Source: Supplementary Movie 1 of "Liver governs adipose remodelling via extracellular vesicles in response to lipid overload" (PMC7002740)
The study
The authors feed mice a high-fat diet, collect extracellular vesicles (EVs) released by primary mouse hepatocytes, and test whether these vesicles act on fat cells in culture and in mice.

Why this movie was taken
It is an in vitro test of contact between hepatocyte EVs and fat cells. EVs from primary hepatocytes were labelled with the green dye PKH67, cleaned of free dye micelles by density gradient, and added to the medium of 3T3-L1 cells (mouse line; called mature adipocytes in the results, preadipocytes in the methods). Green reports the PKH67 dye carried by the EVs; blue is the nuclear dye Hoechst 33258; the grey image appears to be transmitted light. Single panel, 15 frames, taken on an Operetta High Content Imaging system. The paper describes 5 h of co-culture; the frame interval is not given and no clock or scale bar is visible. The diet of the donor mice is not stated for this movie.

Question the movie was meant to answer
Does the green EV label become associated with the cells over time and, if so, when and where?

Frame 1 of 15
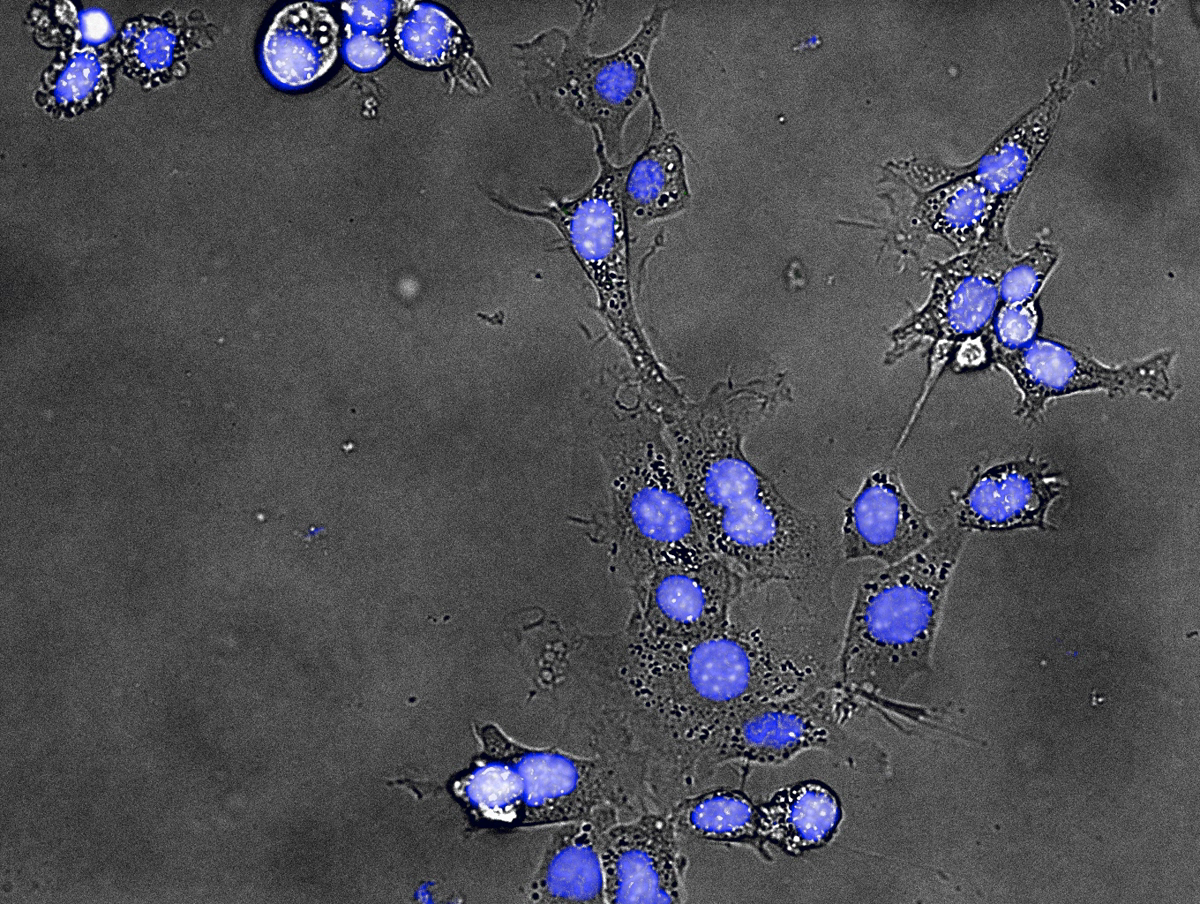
These 3T3-L1 cells belong to the mouse fat lineage, which differentiates from fibroblast-like preadipocytes into cells that store triglyceride in lipid droplets. In the body, such cells receive signals from other organs, and the experiment asks whether vesicles shed by hepatocytes could carry one. In other cells, EVs bind the surface, then fuse there or are endocytosed and carried toward perinuclear endosomes and lysosomes. PKH67 sits in the EV membrane by its lipid tails, so it will report where that dye goes; it cannot by itself prove that EV cargo reaches the cytosol.

At the start, no PKH67 signal is detectable on or between the cells, giving a baseline with little cell-associated dye; dispersed single EVs could lie below detection. Most cells are adherent and spread, with thin lamellae and long processes. Many small refractile granules crowd around their nuclei, probably lipid droplets with some other vesicles. Without large droplets, the cells look closer to preadipocytes or early adipocytes than to fully lipid-filled ones. Hoechst marks nuclei with the bright chromocentres typical of mouse cells, and one touching pair may be a binucleate cell or recent daughters. A few cells are rounded or knobbly, and one small, intensely stained nucleus suggests a dying cell, so health already varies.

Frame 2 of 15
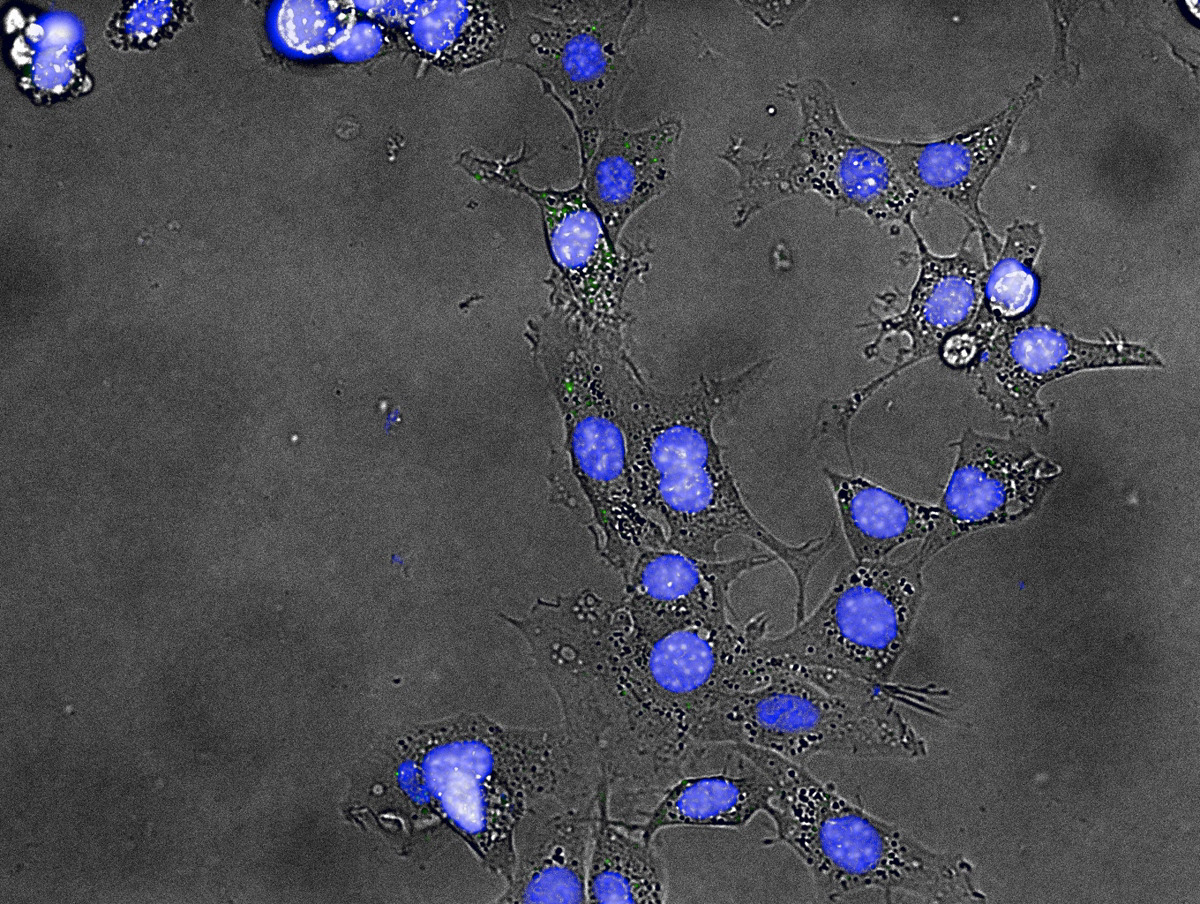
The cells have begun to collect PKH67 label, as discrete puncta rather than a diffuse wash. The dye is therefore still concentrated in small structures, either EVs or EV clusters bound at the surface or early endosomes that have gathered several vesicles. A single optical view cannot separate these. Uptake is uneven: the slender cell near the top of the central chain carries the most puncta, around its nucleus and out along its process, while its neighbours have a few and many cells almost none. The open substrate stays dark, which argues against label simply settling everywhere.

The cells are also remodelling actively. The contracted mass at the lower edge, whose two overlapping nuclei could belong to one cell or two, has flattened into a broad, spread sheet, and other cells have pushed out new lamellae and processes, probably by actin-driven protrusion and new adhesions. Some of the earlier rounding was therefore reversible and not a sign of death. The paired nuclei in the central chain remain together in what looks like one cytoplasm, favouring a binucleate cell.

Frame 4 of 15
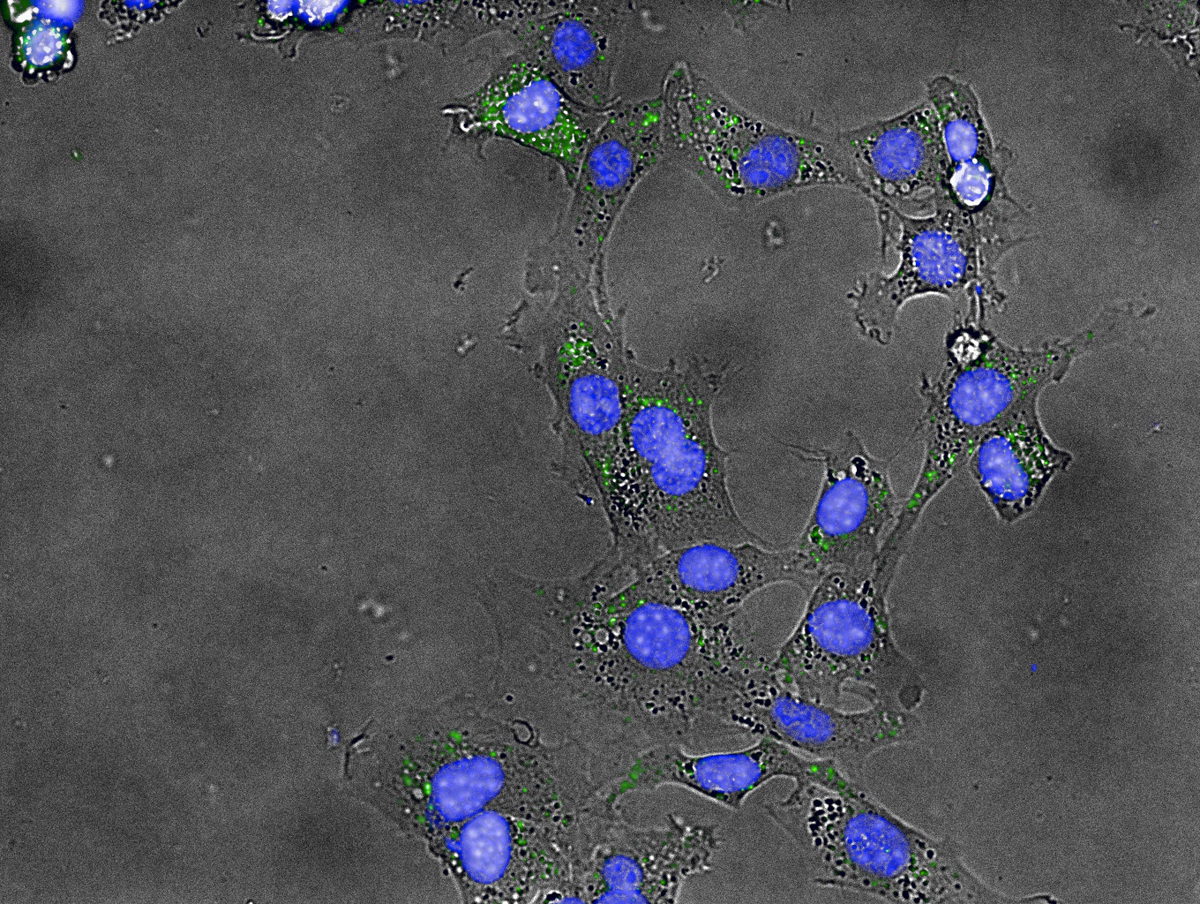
Cell-associated PKH67 is accumulating fast and is no longer confined to a few cells: the summed label has risen more than tenfold over two frames, most spread cells now carry puncta, and the early leader in the upper chain has filled much of its cytoplasm with them while its nucleus stays clear. Several cells gather label to one side of the nucleus, as in the binucleate cell, and others hold it along their processes. That pattern fits endocytosed vesicles being carried inward along microtubules, though surface-bound EVs or transferred dye could contribute. Some dense groups of refractile granules carry little label, so the dye is not simply filling every droplet. A knobbly, rounded cell has also gained label, a reminder that association need not mean healthy uptake.

Motility continues: the heavily labelled cell has climbed past its neighbour, and a cell from the right-hand group has crept over to meet the chain. At the lower edge, the two overlapping nuclei have moved apart with a cell border running between them, so they probably belong to two cells that had been piled together.

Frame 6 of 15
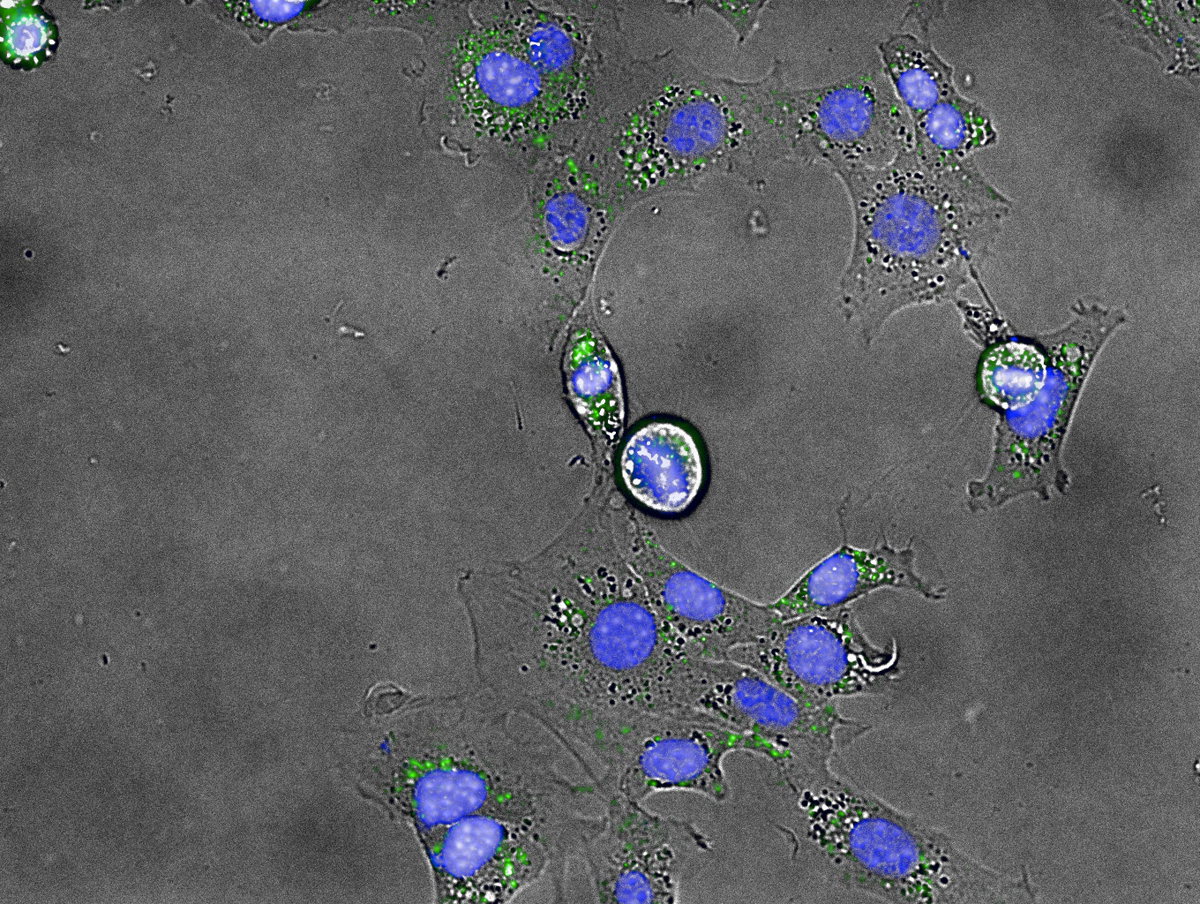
Some of these cells now appear to be entering mitosis while carrying EV label. The binucleate cell in the central chain withdrew its lamellae, first keeping a short tail and then becoming a sphere, with its Hoechst signal merged into one clumped mass. In the right-hand group, a cell that was spread and labelled along its process has rounded too, and its Hoechst signal forms a compact bar, as expected of a metaphase plate. Mitotic cells round by loosening adhesions and tensing cortical actomyosin; death or detachment remains possible until they divide. Division would support a preadipocyte-like state, since mature adipocytes rarely divide.

Puncta persist around the chromosomes, so dye-bearing vesicles would probably be shared between daughters. Rounding thickens cells and adds optical glare, so their brighter rims need not mean more uptake. Accumulation nevertheless continues: outside the rounded cells the summed label is about one and a half times that of frame 4. The early leader has spread against its neighbour, and its dense label now forms separate puncta around the nucleus, spread over a wider area rather than lost.

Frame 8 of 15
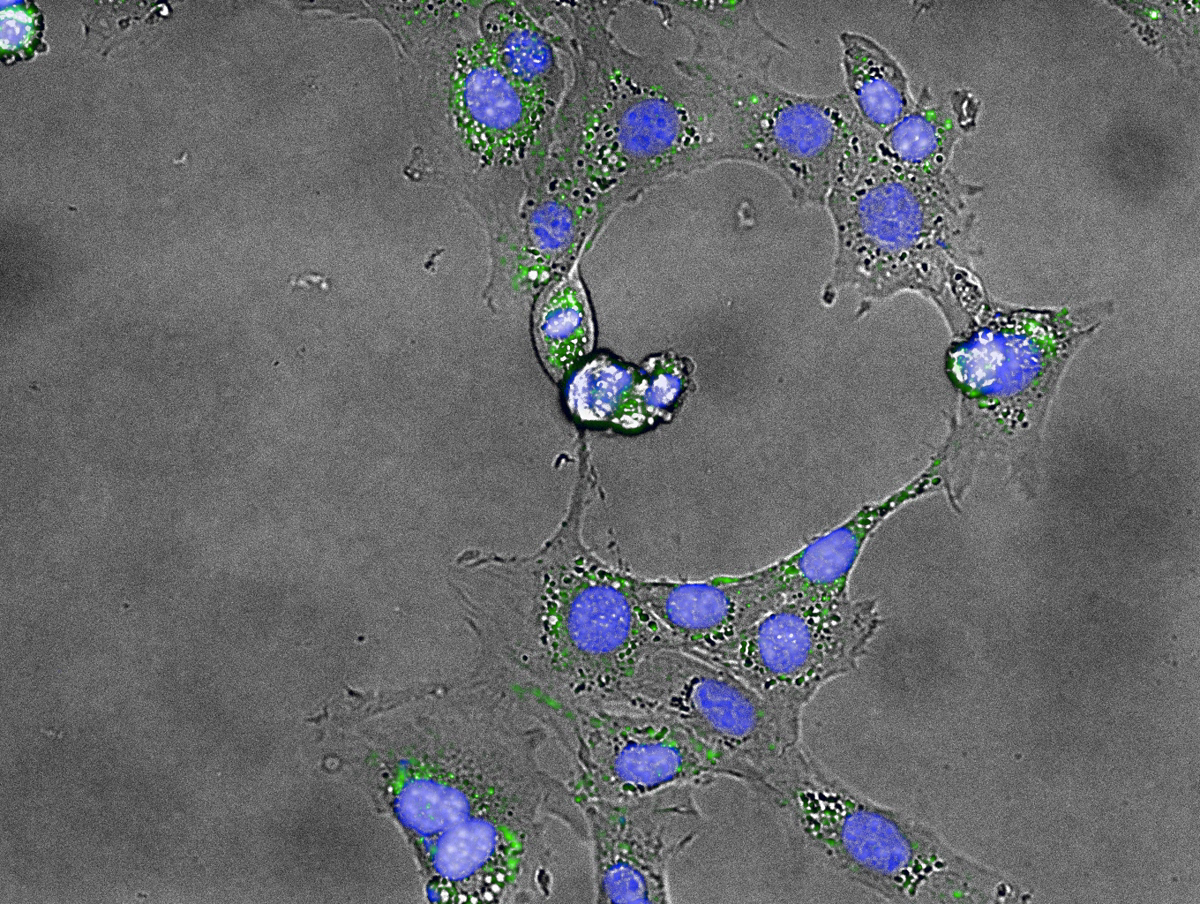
The large rounded cell in the central chain has begun to split its chromosomes. Its Hoechst mass first lengthened into a plate-like band, then separated into two masses in lobes of unequal size with knobbly surfaces. This supports chromosome segregation and an attempt at cytokinesis, with blebbing where cortical actomyosin detaches from the membrane. Whether the cut will be completed is not yet clear. The uneven split might reflect its binucleate origin, but apoptotic fragmentation remains possible until the lobes respread. PKH67 appears in and around the lobes, though glare blurs the amounts.

The rounded cell on the right showed a bar, then a ring-like Hoechst pattern, as if its metaphase plate had tipped face-on; it now overlaps its neighbour too closely to confirm division. The slender cell beside the dividing one has also condensed its chromatin into a bar and may be in metaphase.

Below, a labelled cell has extended a long process to the right-hand group, with puncta along it. Spread cells are still gaining label, by roughly a quarter since frame 6, and several lower cells now hold puncta around their nuclei among the granules, favouring continued uptake and inward trafficking.

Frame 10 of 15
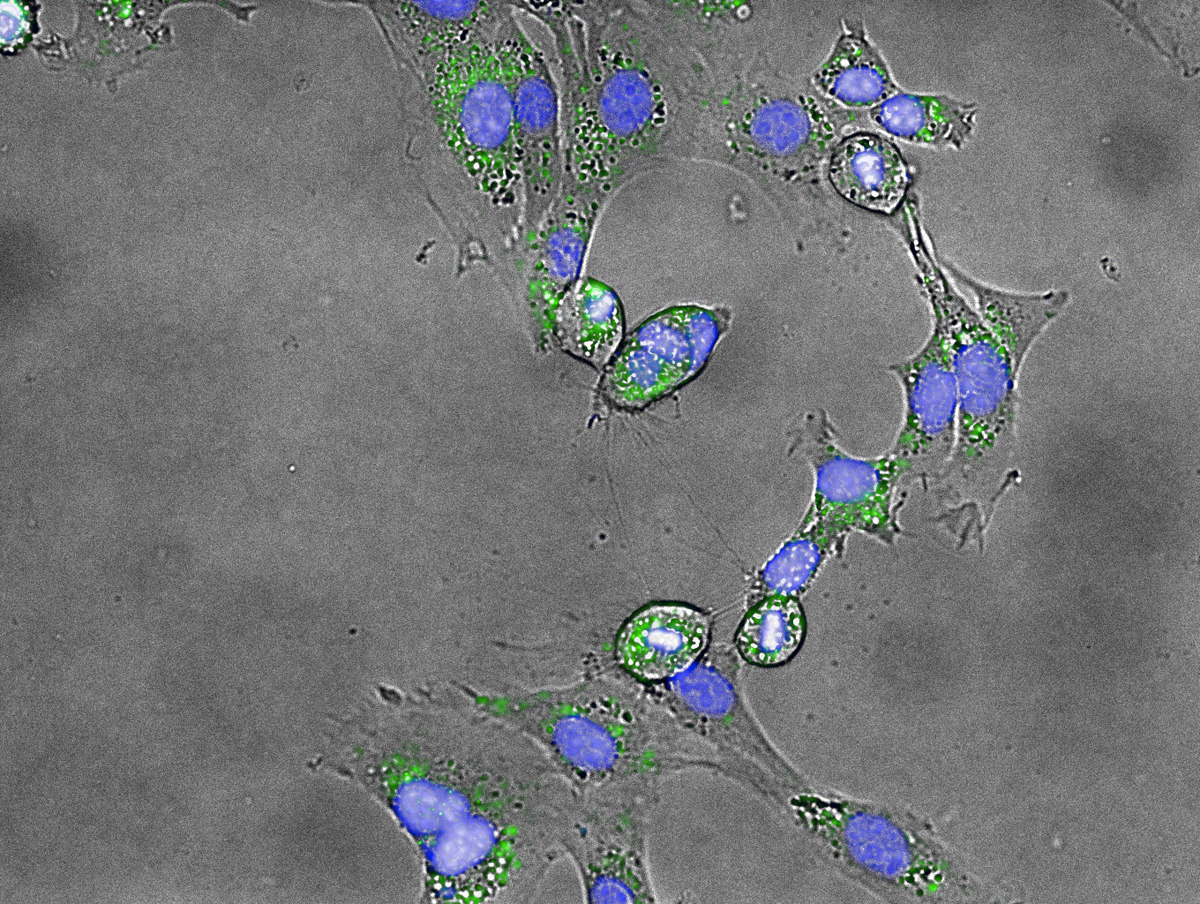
More cells are entering mitosis with EV label aboard. Two of the lower spread cells and one in the upper right group have pulled in their lamellae, rounded up and condensed their chromatin, the lower two into metaphase-like bars. PKH67 puncta sit around the chromosomes, as expected if the spindle region excludes vesicles. So many mitoses favour proliferating preadipocytes; in other work, 3T3-L1 cells pass through about two rounds of division when induced to differentiate [PMC4898700], but this movie cannot show that cause.

Exit looks less orderly. The blebbing central cell showed three chromatin masses in frame 9 and has now drawn together into one smooth-edged oval, with thin retraction fibres still fixed to the substrate. Its chromosomes probably went to more than two poles and cytokinesis failed or regressed, although tightly apposed daughters remain possible. Smoothing argues against apoptosis. The right-hand rounded cell has respread with one nucleus: it and its neighbour entered with two nuclei and still have two, now with a cell border between them. The simplest reading is exit from mitosis without division. The slender cell keeps condensed chromatin, perhaps delayed by Hoechst and illumination.

Label on the cells has grown by about another third since frame 8, so uptake continues through all this.

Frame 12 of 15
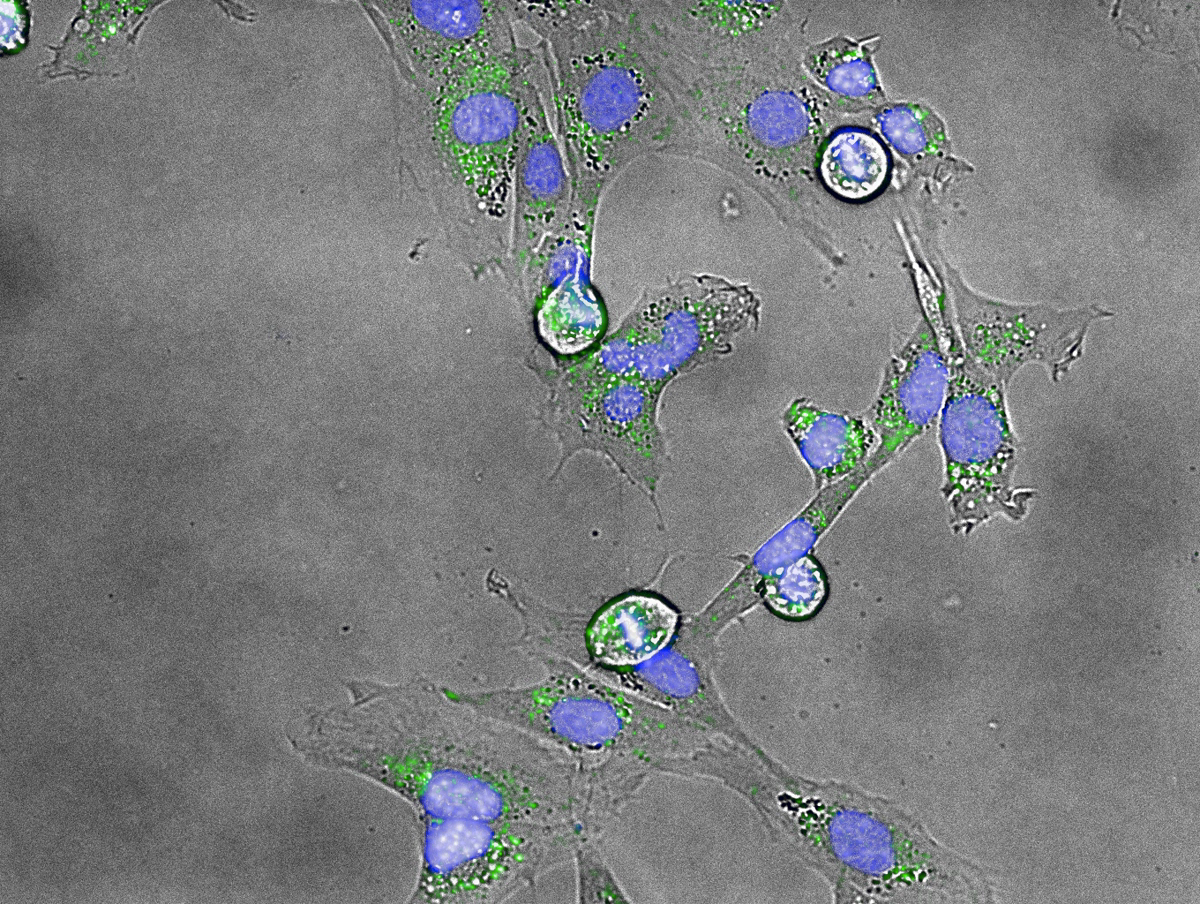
The central cell has left mitosis and respread with EV label aboard. Its smooth oval flattened and pushed out ruffling lamellae in two directions, and its chromatin reformed as four nuclei: three joined in a lobed chain and a separate rounder one, already distinct in frame 11. No clear boundary divides the cytoplasm, so multipolar or uneven segregation followed by failed cytokinesis is likelier than two overlapping binucleate daughters. Respreading argues further against apoptosis. PKH67 puncta now lie scattered around its nuclei, so labelled compartments survived the attempt.

The other rounded cells have not divided. One lower cell keeps a bar-like plate that only tilts. Its neighbour's chromatin now looks like a round patch and the upper right cell's like a ragged bar, neither separated into two sets. A metaphase plate tipped face-on would look like this; chromosome scattering cannot be excluded. The slender cell is still a sphere, but its chromatin is hard to read against the neighbouring nucleus and the glare.

Spread cells keep perinuclear puncta and are still gaining label, though more slowly, by some 10 to 17% over two frames. The brightening transmitted image partly hides this gain.

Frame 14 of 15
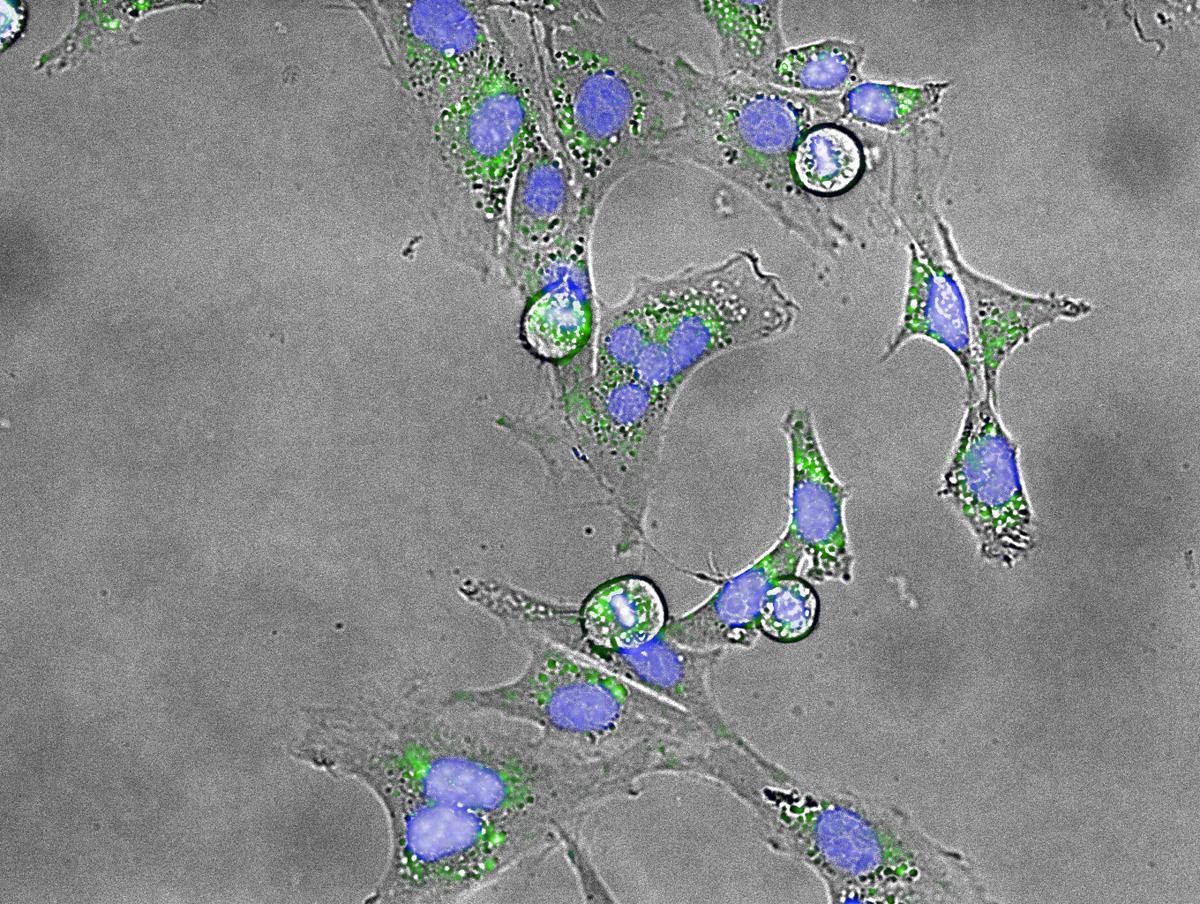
The central cell has settled into interphase after the abnormal mitosis: its four nuclei have rounded and enlarged, three of them clustered and the fourth drawn up close, while a broad lamella spreads from one side. Four nuclei in apparently shared cytoplasm fit failed cytokinesis after multipolar or uneven segregation, though two overlapping binucleate daughters remain possible. PKH67 puncta surround the nuclei.

The remaining rounded cells are still undivided. The larger lower one holds its metaphase-like bar, its smaller neighbour keeps a round patch of chromatin, and the upper right one shows a ragged bar. None visibly separates its chromosomes, consistent with a prolonged spindle checkpoint.

The long process that linked the lower cells to the right-hand group thinned and then broke, and the cells on either side contracted, as when adhesions release under actomyosin tension. A neighbour crept down and elongated, carrying its puncta along. In the right-hand group, a cell crawled away with its nucleus but left a labelled lobe of cytoplasm without a nucleus still stuck in place, joined by a narrowing neck. Front protrusion has outrun release of that part, so the cell's EV label is being stretched between two compartments. Label looks denser in the compacted cells, probably from crowding rather than fresh uptake.

